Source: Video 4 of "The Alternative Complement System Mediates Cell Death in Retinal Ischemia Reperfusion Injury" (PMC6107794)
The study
The authors use a mouse model of retinal ischemia reperfusion injury to ask whether the complement system has a role in it. In anaesthetised 8-9-week-old mice, a 30-gauge needle in the anterior chamber of the left eye, connected to a raised saline reservoir, increases the intraocular pressure for 45 min; the needle is then withdrawn.

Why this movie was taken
It is part of checking the surgical model directly, by filming the living fundus during the operation. This is fluorescein angiography, a single view through the dilated pupil with a Micron III retinal imaging microscope. Green is fluorescein sodium (0.1 ml of 2%, injected intraperitoneally), a dye carried in the blood; the branching lines are retinal vessels. The recording covers the change from the ischemia phase to the reperfusion phase, when the needle is removed. The strain of this animal is not stated (probably wild-type C57BL6). No clock or scale bar is shown, and the frame interval is not given.

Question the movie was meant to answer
What do the retinal vessels and the choroidal circulation look like in angiography across the release of pressure, and does anything change?

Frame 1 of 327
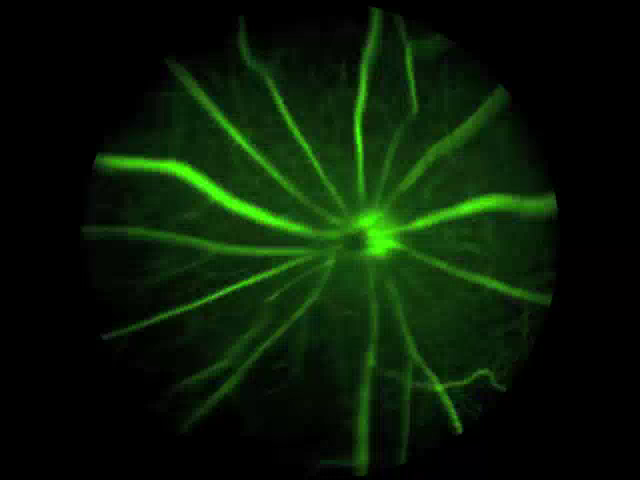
The mouse retina has two blood supplies. Branches of the central retinal artery radiate from the optic disc, feed capillary beds of the inner retina and drain through veins back to the disc. The choroid, behind the pigment epithelium, supplies the photoreceptors. Blood enters the eye only while arterial pressure exceeds intraocular pressure, so a raised saline column can stop both circulations. Fluorescein marks plasma that has reached a vessel, and withdrawing the needle will test whether each bed refills.

The eye is presumably still ischemic here. The large radial vessels contain dye, but unevenly: a few are strongly filled while their neighbours are faint, and little capillary mesh is resolved apart from fine branches in one peripheral patch. Several trunks are wide in the periphery but thin and dim toward the disc, which would fit compression where they cross it, with dye-laden blood probably held upstream. The bright patch at the disc may be dye pooled in the central vessels. Between the vessels the fundus is dark, so the choroid adds little of its usual diffuse glow, consistent with poor choroidal perfusion, although pigment also masks it. A still frame cannot show whether blood is moving, and dye in a vessel does not prove flow.

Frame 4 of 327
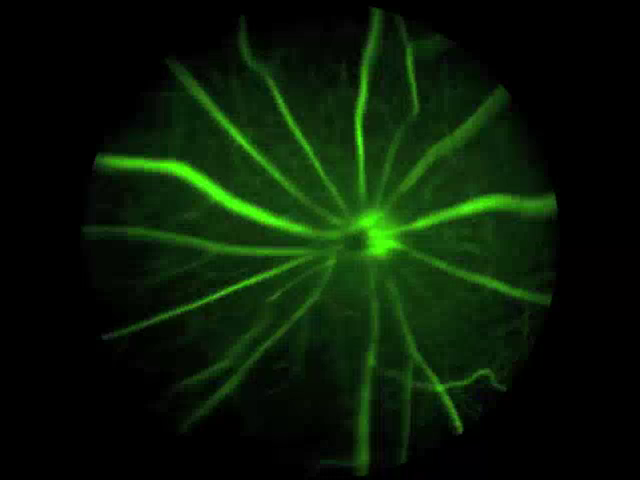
The retinal circulation shows no refilling yet, and the eye still looks ischemic. Each radial vessel keeps its own dye level: the strongly filled trunks stay strong, their faint neighbours stay faint, and the narrowed, dim segments near the disc have neither widened nor brightened. No front of fluorescein moves along any vessel, and no new capillary mesh or choroidal glow appears between them.

This fits blood standing still or creeping while intraocular pressure opposes arterial inflow, but it does not prove arrest. Evenly dyed plasma can flow without changing a vessel's brightness, and the real time spanned by these few frames is unknown. The useful point is that the uneven filling persists from frame to frame, giving a baseline against which refilling after needle withdrawal can be judged.

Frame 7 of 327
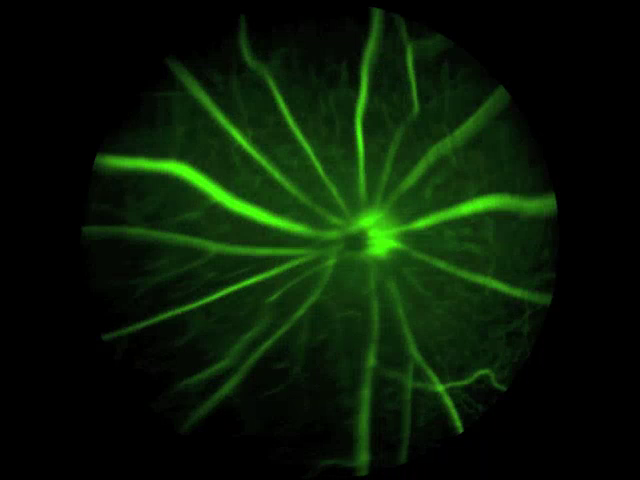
The retina still shows no reperfusion. The strongly and weakly filled trunks keep their differences, their dim, narrowed segments beside the disc persist, and no front of fluorescein travels along any of them.

Faint small branches are now easier to make out between the trunks, especially in the peripheral retina. They emerge gradually and almost everywhere at once, without spreading from an artery or from the disc, and no trunk brightens or widens with them. Capillary refilling would probably follow brightening of the feeding arteries, so this is more likely video compression settling into finer detail than new inflow. The first note's impression of sparse small-vessel filling therefore needs softening, because some fine vessels away from that one patch already hold dyed plasma, either trapped there or moving very slowly. The slight lift in background haze is too small and diffuse to count as choroidal filling.

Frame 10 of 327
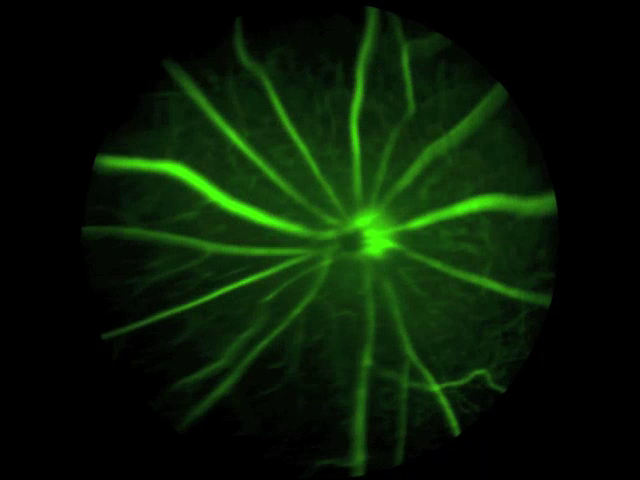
The retinal vessels still show no reperfusion. Strong and weak trunks keep their relative dye levels, the segments beside the disc stay dim and narrow, and neither new capillary filling nor a rise in choroidal glow accompanies them.

What did change is the position of the eye: the disc and the radial vessels shift slightly together, without changing their arrangement. That points to a small movement of the whole globe relative to the camera, not to vessels being displaced within the retina. Breathing, or a light tug from the needle or the hands working on it, could each cause this, and one small shift cannot tell them apart or show that the needle has left. The slight widening and softening of some trunks comes with the movement, so it is better read as motion blur than as vessels dilating while pressure falls.

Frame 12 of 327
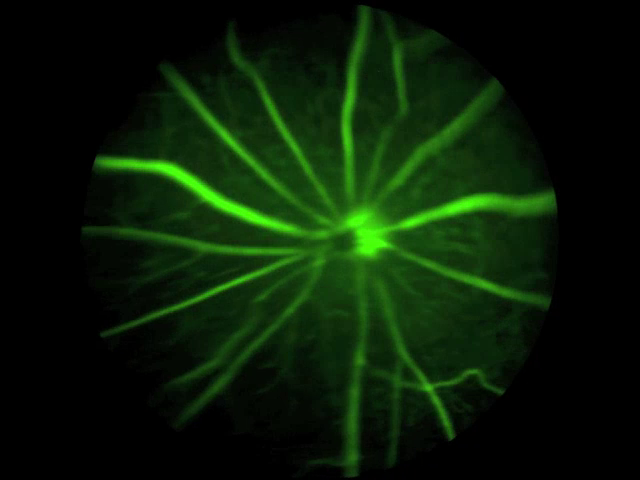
The retina remains without visible reperfusion while the globe keeps moving. The disc and the radial trunks shift sideways together, by roughly a trunk's width, and keep their branching pattern, so the eye has turned or slid relative to the camera rather than the vessels moving within the tissue. This displacement is clearer than the last and could come from handling of the needle, but a breath or a camera adjustment would look much the same, so it does not date the pressure release.

The strongly filled trunks keep their lead over the faint ones, their segments beside the disc stay narrow and dim, and the dark gap next to the bright central dye persists. Fine peripheral branches look softer, probably from motion blur or compression, since the trunks feeding and draining them lose no dye. If intraocular pressure has begun to fall, neither the retinal vessels nor the choroid shows it yet.

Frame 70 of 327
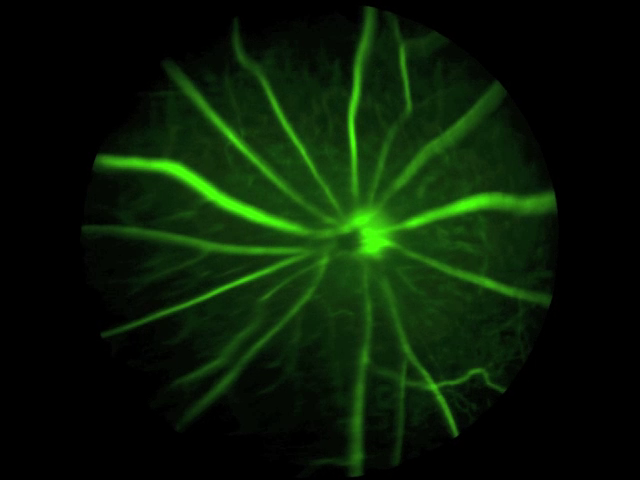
The retina is still not reperfused, but its blood is not completely still. The strongly filled trunks remain far brighter than their faint neighbours, their segments beside the disc stay narrow and dim, and no diffuse choroidal glow has developed. Inside several trunks, however, faint bands in the dye creep slowly toward the disc, by about one trunk width over the second half of this interval, while the tissue beside them stays in place. This fits a residual trickle draining toward the disc in the wide trunks, which look like veins. At least two thinner trunks show the same inward creep; if they are arteries, their blood is slipping backward rather than entering.

The globe's small sideways shifts recur at regular intervals, about every 10 to 12 frames, carrying disc and vessels together. Breathing of the anaesthetised mouse is therefore the likeliest cause, and the earlier suggestion of needle handling now looks weaker.

Some radial vessels, notably one running straight to the disc, look thinner and more sharply bright, and the fine peripheral branches are clearer. Because edges sharpen across several vessels and the capillaries together, with no filling front, this is probably better focus or less motion blur. Local vasoconstriction cannot be excluded, but selective narrowing would not explain the clearer capillaries.

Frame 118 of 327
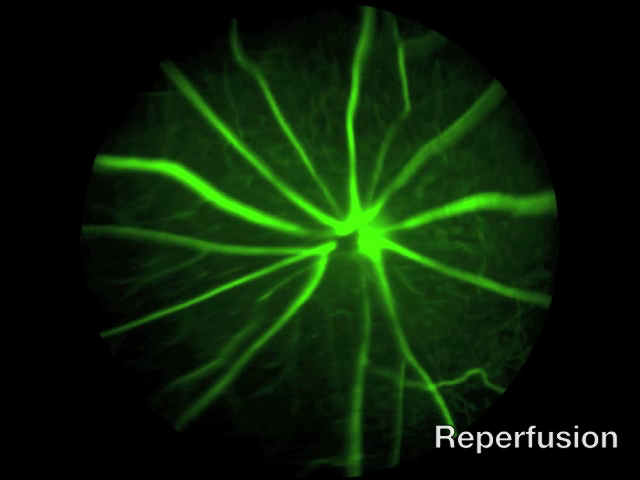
The retina is beginning to reperfuse, with fresh dyed plasma returning first at the optic disc. The central dye starts to extend into the dim vessel roots around frames 88 to 95, almost two breathing cycles before the authors' "Reperfusion" caption begins to fade in at about frame 106. The roots then brighten steadily from breath to breath, so neither breathing nor focus explains it, and a single pulse is unlikely. Falling intraocular pressure probably lets blood re-enter the segments that had collapsed or emptied beside the disc, although the pressure itself is not shown.

By the end of the interval a bright front of dye has started outward from the disc along several trunks, while their middle and peripheral parts are still at ischemic levels. A front leaving the disc is what arterial inflow should produce; draining veins would fill toward it. Refilling is uneven: the most strongly dyed trunks still taper and dim near the disc, and the peripheral ends and capillary mesh have barely changed. Diffuse glow between the vessels has risen only slightly, too little to show choroidal recovery.

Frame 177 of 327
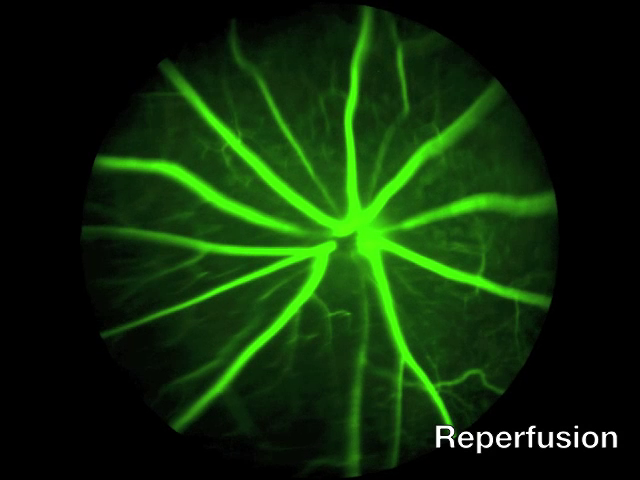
Arterial inflow is now directly visible: a front of fresh dyed plasma travels outward from the disc along about eight radial trunks and stays behind as lasting filling. Beside the disc the front passes around frames 108 to 126. The fastest arteries carry it well toward the periphery by about frame 145, roughly two to three breaths later, while the slower ones, including two that run close together to one side of the disc, take several breaths and are still filling at their far ends. The outward direction identifies these trunks as arteries, and the different speeds suggest that their resistance to refilling differs. The filled arteries also look about one and a half times wider near the disc, as higher transmural pressure would make them, although glare from bright dye adds apparent width.

Fine side branches have appeared along some of them, probably arterioles carrying dye toward the capillary beds. The trunks between the arteries have barely changed: some remain faint, and the two wide trunks that held strong dye during ischemia still taper beside the disc. These are probably veins that still await blood returning through the capillaries.

Diffuse glow between the vessels has risen by about a third. Recovery of the choroid may be starting, but deep retinal capillaries and scattered light from the brighter arteries could contribute.

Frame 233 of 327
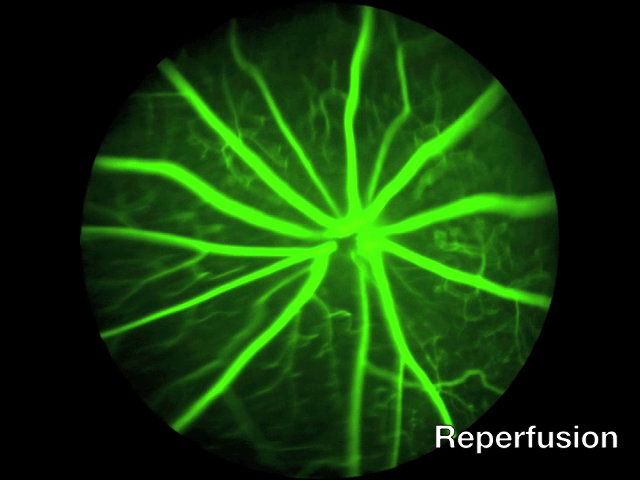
Reperfusion has now passed through the retinal microcirculation and is reaching the veins. Loops and twigs of capillaries and small arterioles hold dyed plasma beside arteries that filled earlier, most clearly in a tuft to one side of the disc, and they persist through the breathing motion. Filling is still patchy, perhaps because branches reopen at different pressures.

Venous return follows, about seven or eight breaths behind the arterial fronts. The faint trunks above and below the disc brighten first away from the disc, around frames 195 to 212, and beside it last, around frames 221 to 233. Dye therefore moves toward the disc, the opposite direction to the arterial fronts, which identifies these trunks as draining veins. The two wide trunks that tapered beside the disc also brighten and widen there late in the interval and join the central dye. In the color recording of the reperfused retina these two are the broad, dark vessels, as veins should be. Returning blood and lower intraocular pressure would both help reopen their outlets at the disc.

The diffuse background glow rises by about another third, and does so in every sector. Refilling of the choroid is a likely contributor, but deeper retinal capillaries and scattered light cannot be separated from it.

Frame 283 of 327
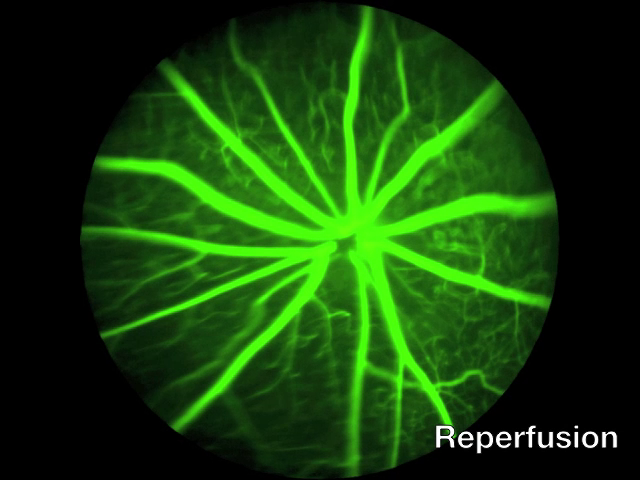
Reperfusion is now spreading through the capillary beds, while the large radial trunks have mostly reached a plateau. Between two arteries running out below and to one side of the disc, isolated capillary tufts have become part of a finer, more continuous mesh that persists through the breathing motion. Blood is probably recruiting more capillaries as perfusion pressure recovers. The opposite lower sector remains darker and sparser, but it looks the same in the companion angiogram of this eye before pressure was raised. That contrast therefore belongs to the view or the local anatomy and is not evidence of failed refilling.

At the disc, the last dim gap in one wide vein has closed, and the vein below the disc has broadened at its root. Both fit continued reopening of the venous outlets as blood returns. Dye in the trunks is near saturation, so their steady brightness says little about flow.

Background glow has risen further, by about 15 percent and in every sector. This strengthens the case for choroidal refilling, though deeper retinal capillaries and scattered light may contribute. No focal cloud spreads from a vessel to suggest obvious leakage.

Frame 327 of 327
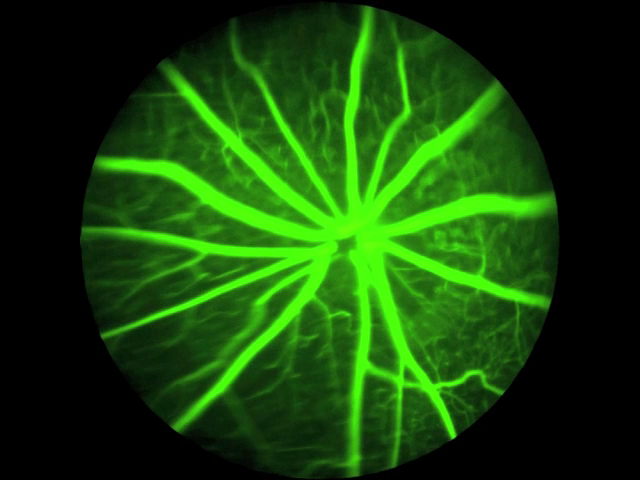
The retina ends the movie reperfused, with only slow, late changes left. The large trunks hold their plateau, while smaller vessels still gain dyed plasma: the thin vein above the disc is somewhat broader and brighter, and the winding branch that crosses between trunks below and to one side of the disc is more strongly filled. Both changes last through the breathing cycle, consistent with continued recovery of perfusion pressure, although glare near saturation can add apparent width.

The diffuse glow rises by roughly another tenth in every sector, slightly more where the capillary mesh is clearest. Over the whole release it has more than doubled, reaching nearly nine tenths of the level in the companion angiogram of the same eye before pressure was raised, if dye and exposure were comparable. The darker lower sector has recovered by about the same fraction as the others, so its darkness does not mark poorer refilling. Choroidal refilling is the likely source of much of this glow, but the view cannot separate it from deep capillaries, scattered light or slight diffuse leakage.

Across the release, then, the retinal circulation clearly refills, from arteries through capillaries to veins. Choroidal recovery is supported but not isolated, and neither absolute flow speed nor later tissue injury can be judged here.

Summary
The inner retina is fed by arteries and drained by veins at the optic disc, while the choroid supplies the photoreceptors. Blood enters only while arterial pressure exceeds intraocular pressure. Through about frame 85, dyed plasma sat unevenly in the radial trunks, dim beside the disc, with only a slow creep toward the disc in several of them. The disc began refilling around frames 88 to 95, before the "Reperfusion" caption appeared at about frame 106. Fronts of dye then ran outward along about eight arteries, leaving the disc around frames 108 to 126 and reaching the far field between about frames 145 and 200. Capillary tufts filled next. Veins filled toward the disc around frames 195 to 233, about seven or eight breaths behind the arteries, and by frame 283 the tufts formed a finer mesh. Diffuse glow rose throughout. No clock is shown, and most images appear twice in the file, so real durations are unknown; breathing, about every 12 frames, is the only internal timer.

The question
For the retinal vessels the answer is clear: trunks with little movement before release, then outward arterial filling, capillary filling and inward venous return, all lasting and far larger than the breathing motion. For the choroid it is partial. Diffuse glow more than doubles, in every sector, and approaches the level in the companion angiogram of the same eye before ischemia, where the same glow fell by more than half as pressure rose. The glow therefore follows perfusion pressure, and choroidal refilling is its likely main source, but deep capillaries, scattered light or slight leakage could contribute. In rats, OCT angiography showed retinal and choroidal perfusion vanishing at high intraocular pressure (PMC5562765), so both beds can be expected to respond. Complete ischemia is not proved: some blood still crept. The needle is not visible, so the link to pressure release rests on the caption.

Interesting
1. Before reperfusion, faint bands in the dye creep toward the disc by about one trunk width over roughly 35 frames, in the wide veins and in at least two trunks that later prove to be arteries. Veins may still drain a trickle, while arterial blood slips backward, perhaps because the raised pressure squeezes it out. Moderate to high confidence in the movement, low in the cause. Test: track labelled red cells while recording intraocular pressure.

2. Arteries refill at different speeds, the slowest taking two to three times as long as the fastest to fill a similar length. Downstream resistance may differ, for example through capillary constriction: after retinal artery occlusion in mice, pericyte contraction persisted despite reopening (PMC6701129). Different starting volumes or vessel diameters could also explain it. High confidence in the pattern, low in the cause. Test: measure red-cell speed per artery, with pericytes labelled.

3. Vein segments beside the disc are the last parts of the veins to fill, although the arteries start there. Returning blood naturally arrives there last, but raised pressure may also collapse veins at their exit. Moderate confidence. Test: step the pressure up and down while measuring vein diameter near and far from the disc.

